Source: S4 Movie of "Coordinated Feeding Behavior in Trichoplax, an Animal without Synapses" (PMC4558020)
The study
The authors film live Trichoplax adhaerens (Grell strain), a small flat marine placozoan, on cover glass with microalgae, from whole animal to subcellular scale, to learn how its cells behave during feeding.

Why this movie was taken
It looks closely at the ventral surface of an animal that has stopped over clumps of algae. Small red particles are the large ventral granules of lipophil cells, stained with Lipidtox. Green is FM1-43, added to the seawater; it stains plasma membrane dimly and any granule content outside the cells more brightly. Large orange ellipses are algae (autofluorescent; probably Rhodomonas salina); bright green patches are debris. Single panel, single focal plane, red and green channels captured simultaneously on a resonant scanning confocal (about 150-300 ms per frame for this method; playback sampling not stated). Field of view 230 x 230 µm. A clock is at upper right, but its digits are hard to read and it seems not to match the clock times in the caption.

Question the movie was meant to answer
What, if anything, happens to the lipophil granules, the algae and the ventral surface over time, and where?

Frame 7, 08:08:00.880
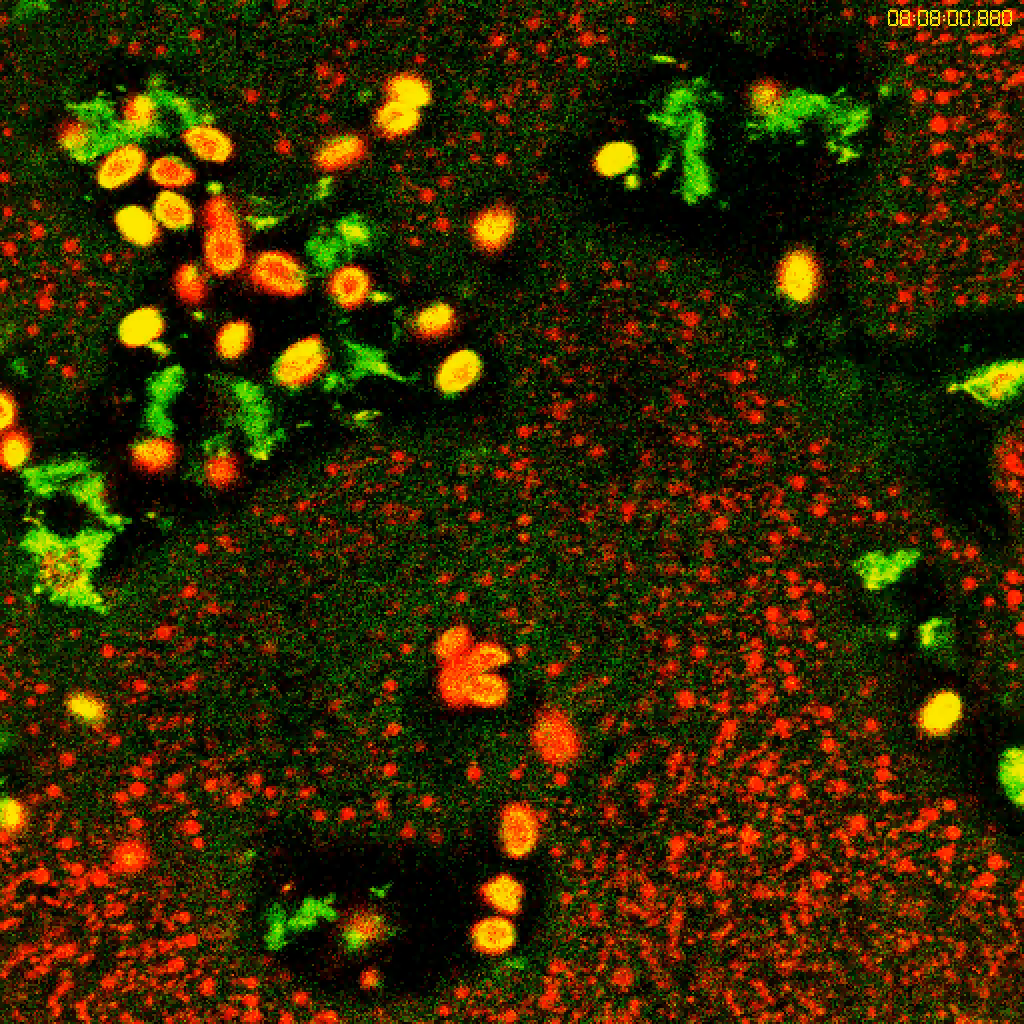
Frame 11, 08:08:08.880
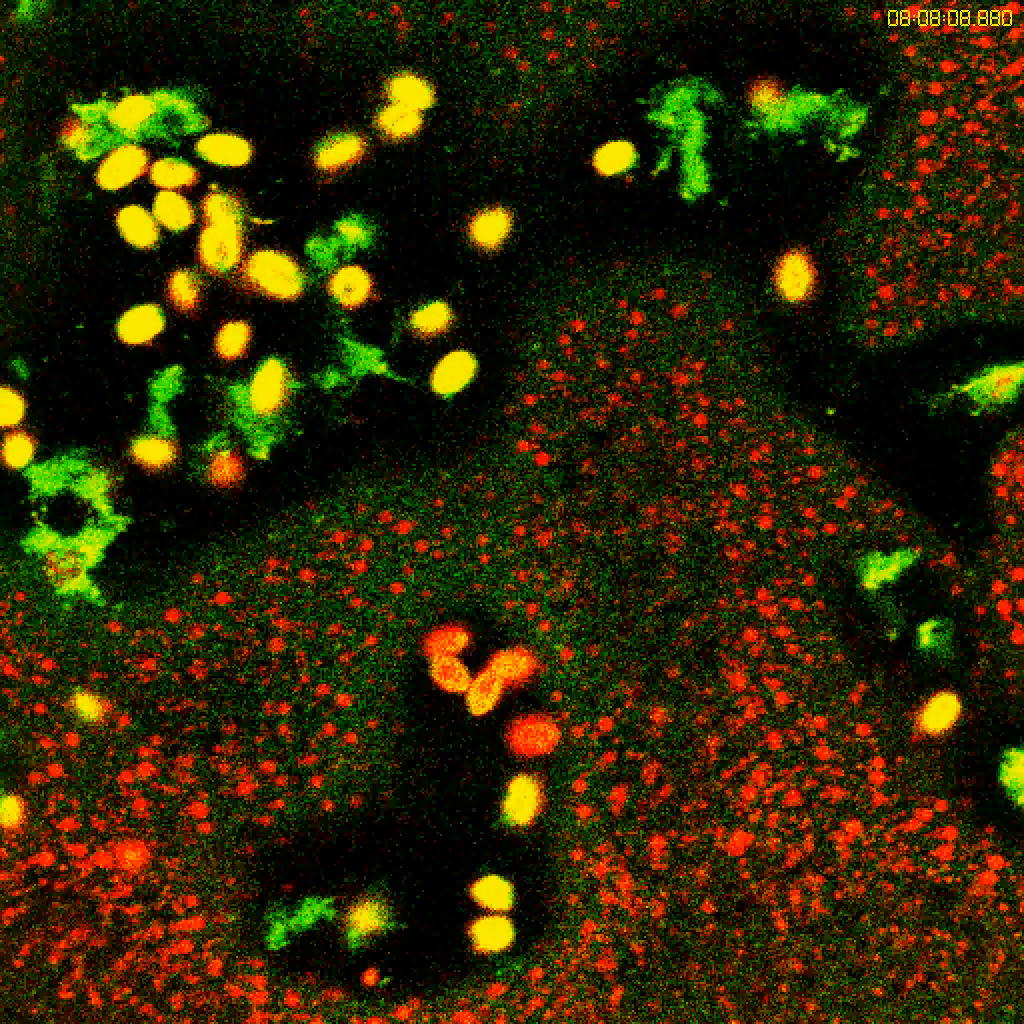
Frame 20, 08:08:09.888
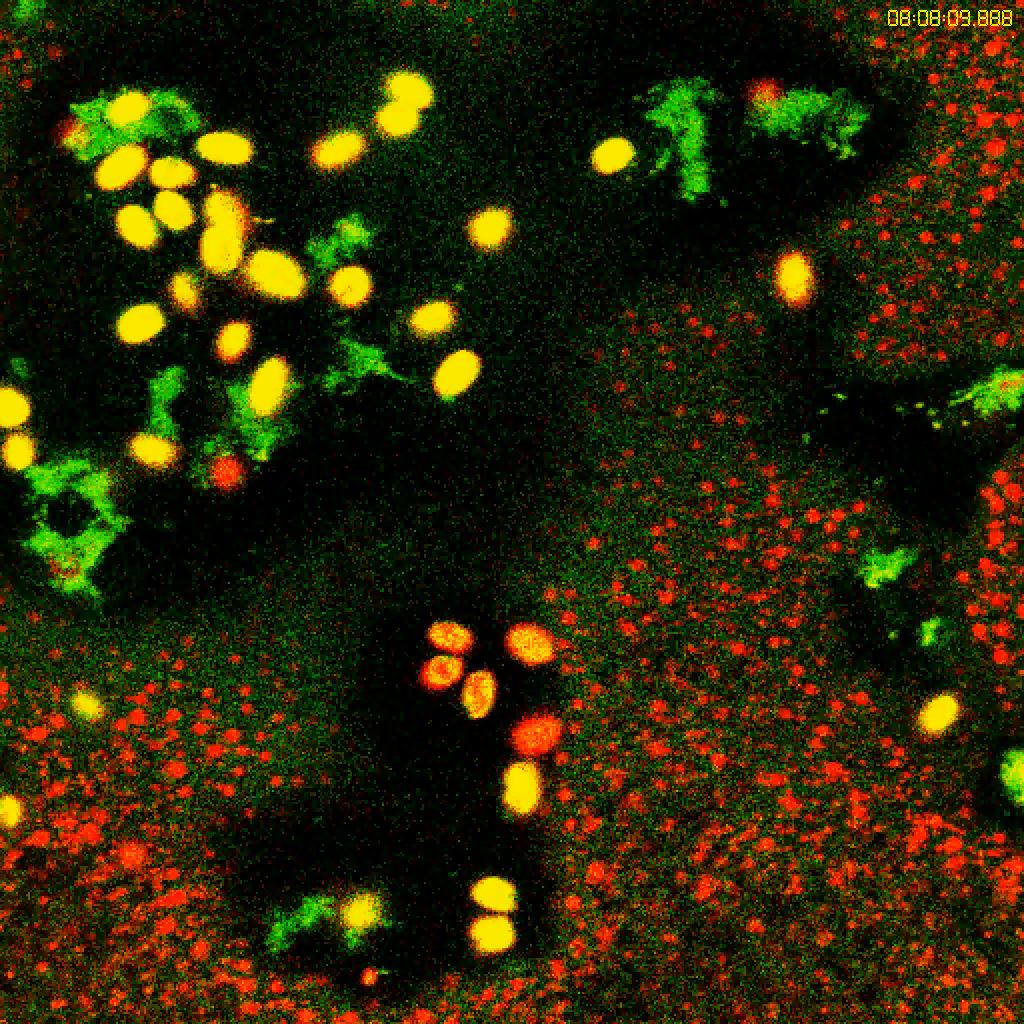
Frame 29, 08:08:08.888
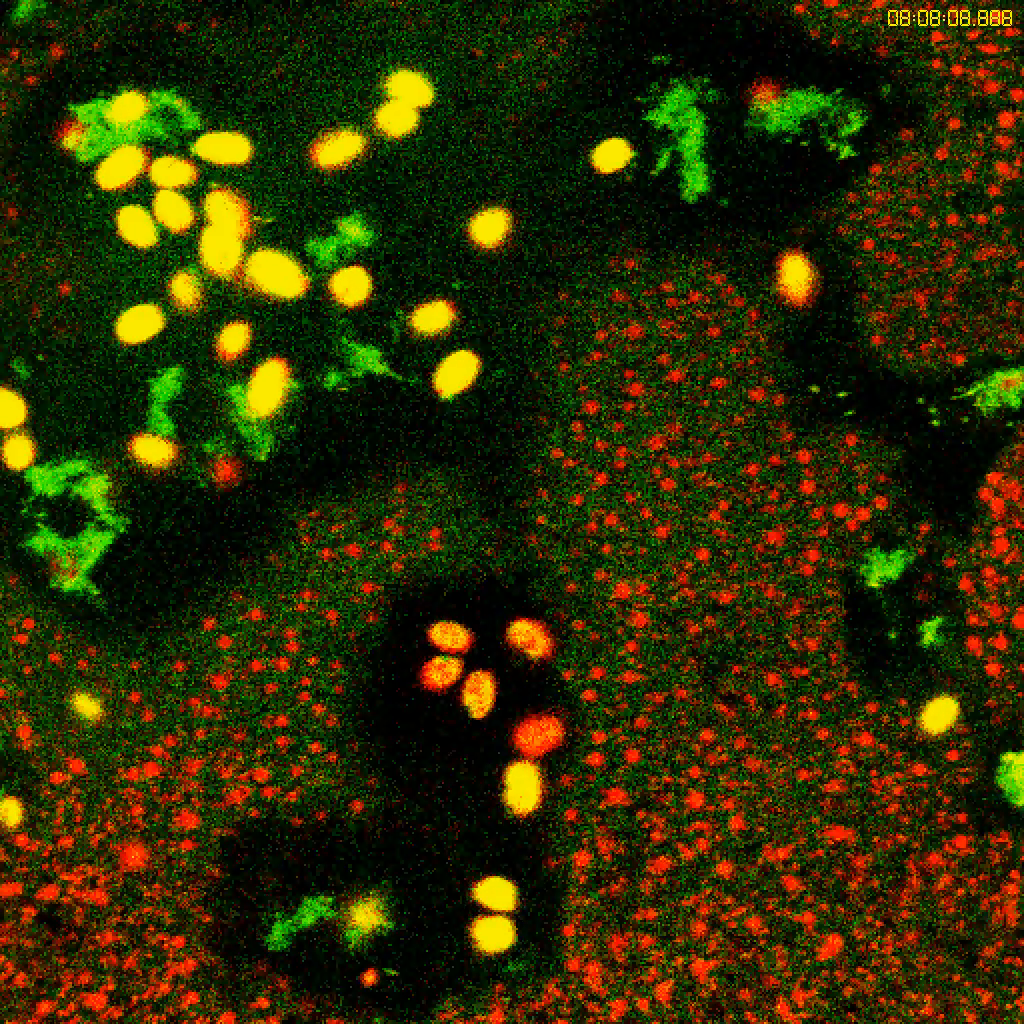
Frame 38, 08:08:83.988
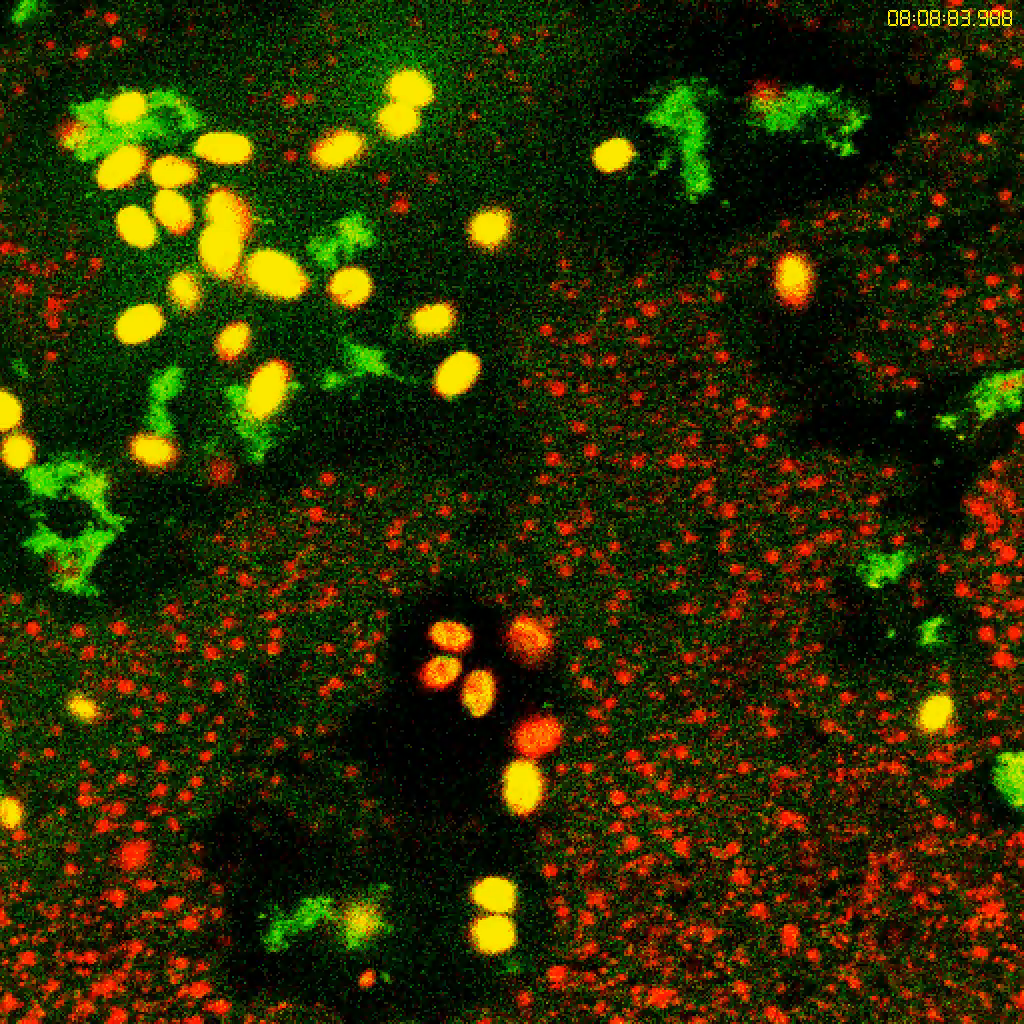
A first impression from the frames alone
Five, not four, central algae are spared, and one touches a lysed neighbour throughout. The notes count four unfilled algae, but the cell between that group and the lysed alga also stays pigment-dominated to the end, even as its lysed neighbour swells against it. The boundary between lysed and spared is therefore about one cell wide. A freely diffusing lytic agent should have reached it, so the agent may be bound to released material, very short-lived, or delivered by contact. Alternatively these cells may be resistant or have arrived after the secretion ended.

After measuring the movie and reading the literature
Five algae stay unburst beside burst ones
Of the algae beneath a feeding Trichoplax, five in the middle of this one movie stay unburst, and one of them ends up pressed against a burst cell that drifted into it only after bursting, so the contact says little about how the lytic agent spreads.

Trichoplax digests algae outside its body. When it stops over a clump, lipophil cells discharge a large granule and nearby algae burst within about a second. Here, burst algae fill with green dye. The first reader noted that five, not four, central algae stay unfilled, and that one touches a burst cell throughout.

The cause of sparing cannot be tested in this movie: there is no viability dye, no depth series, no readable clock, and releases could not be assigned to single algae.

The count is right: 5 of 5 central algae stay unfilled. The fifth keeps a green/red ratio near 0.3 (one-frame maximum 0.45) while its neighbour reaches 0.82 by frame 9. Algae before lysis have a median near 0.30, so the fifth looks untouched, and its small late rise is no more than the surrounding fog. The other four are intermediate, above baseline but unfilled. The fifth is the only one of 8 unfilled objects at frame 26 that abuts a filled alga.

The contact is wrongly timed. When the neighbour filled, the edges were 10 um apart; it then moved up and touched the fifth from frame 15. So the argument that a freely diffusing agent should have reached the fifth loses its main support. What remains is one pair with opposite fates 10 um apart, and a leaking neighbour that did not fill the cell it later touched.

A short, patchy burst, finished before contact, is the simplest reading, at about even odds. I could not show why these five were missed. Position outside the dark feeding pocket gives a weak trend across the field, but the five range from 0.18 to 0.88 in dark surround, overlapping the burst algae, and 10 of 32 burst algae also had little pocket round them. Being thrown from the clump does not explain it either: of eight algae in the lower group at frame 8, five were spared and three burst. A bound agent or individual resistance therefore stays open.

A caution: seven of seven chosen burst algae faded toward orange by the end, so survival must be judged from the whole time course.

The source paper says some scattered algae remain intact, and no figure plots them. A 2025 paper states that some algae near granule release burst while others stayed intact and unstained, still present minutes later. This movie is an ordinary example. Its one extra detail, an intact cell later pressed against a burst one, is a single instance that neither other movie opened can repeat.

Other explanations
1. Agent bound to released material or delivered by granule contact. For: opposite fates 10 um apart; pocket and displacement do not explain the five; paper says released content sometimes persists as a ball. Against: no release assignable to either alga; contact postdates lysis. Untested. About 20%.
2. Individual resistance or threshold. For: 4 of 5 sit above the intact baseline without filling, which may be sublethal staining or just sharper focus; fates differ in like surroundings. No independent test. About 20%.
3. Optical: fifth alga lysed but out of plane. For: weak, soft green edge (gradient 9-18 against 23-30 for the neighbour), though low green alone gives that. Against: red edge as steep as the neighbour's (32.1/32.5 at frame 14; 31.9/31.5 at 66), no swelling, G/R at pre-lysis baseline. A z-stack is needed; about 8%.
4. Segmentation or bleed-through. Rejected: seen in raw frames and line profiles. About 2%.

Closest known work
PMC12013895 (PLoS ONE 2025; opened at passages): nearest. Same dye and behaviour; Fig 8C legend says some algae near sites of lipophil granule secretion swelled, lysed and stained with LipidTOX and FM1-43 while other algae 'remained intact and were not stained'; intact ones were still there at 195.4 s. Left as new here: only the detail, n=1, that an intact alga later abuts a swelling lysed one (not found in the passages read).
PMC11452194 (its preprint; opened at passages): same statements; also discusses a candidate lipophil protein sought as pore-forming-like.
PMC6737977 (opened at passages): lipophils express trypsin, chymotrypsin, phospholipase A2; mucus around lysed debris; no spared-alga result in passages read.
PMC4558020 (source; opened): scattered algae may stay intact.
PMC12855814 (lysozyme in digestion): abstract only, not opened.

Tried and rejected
Pocket position as the cause of sparing: weak field-wide trend, driven partly by doubtful objects, and the central five overlap the lysed. Displacement as the cause: five spared and three lysed in the same scattered group. Granule-release mapping: unusable, 205-422 of about 1,790 granules already score as lost before most lysis. Clock reading: failed. Red loss as lysis sign: saturated. Fifth filling slowly from its neighbour: no excess over fog. End-frame G/R as a test of intactness: rejected. Ejectosome search: nothing relevant.

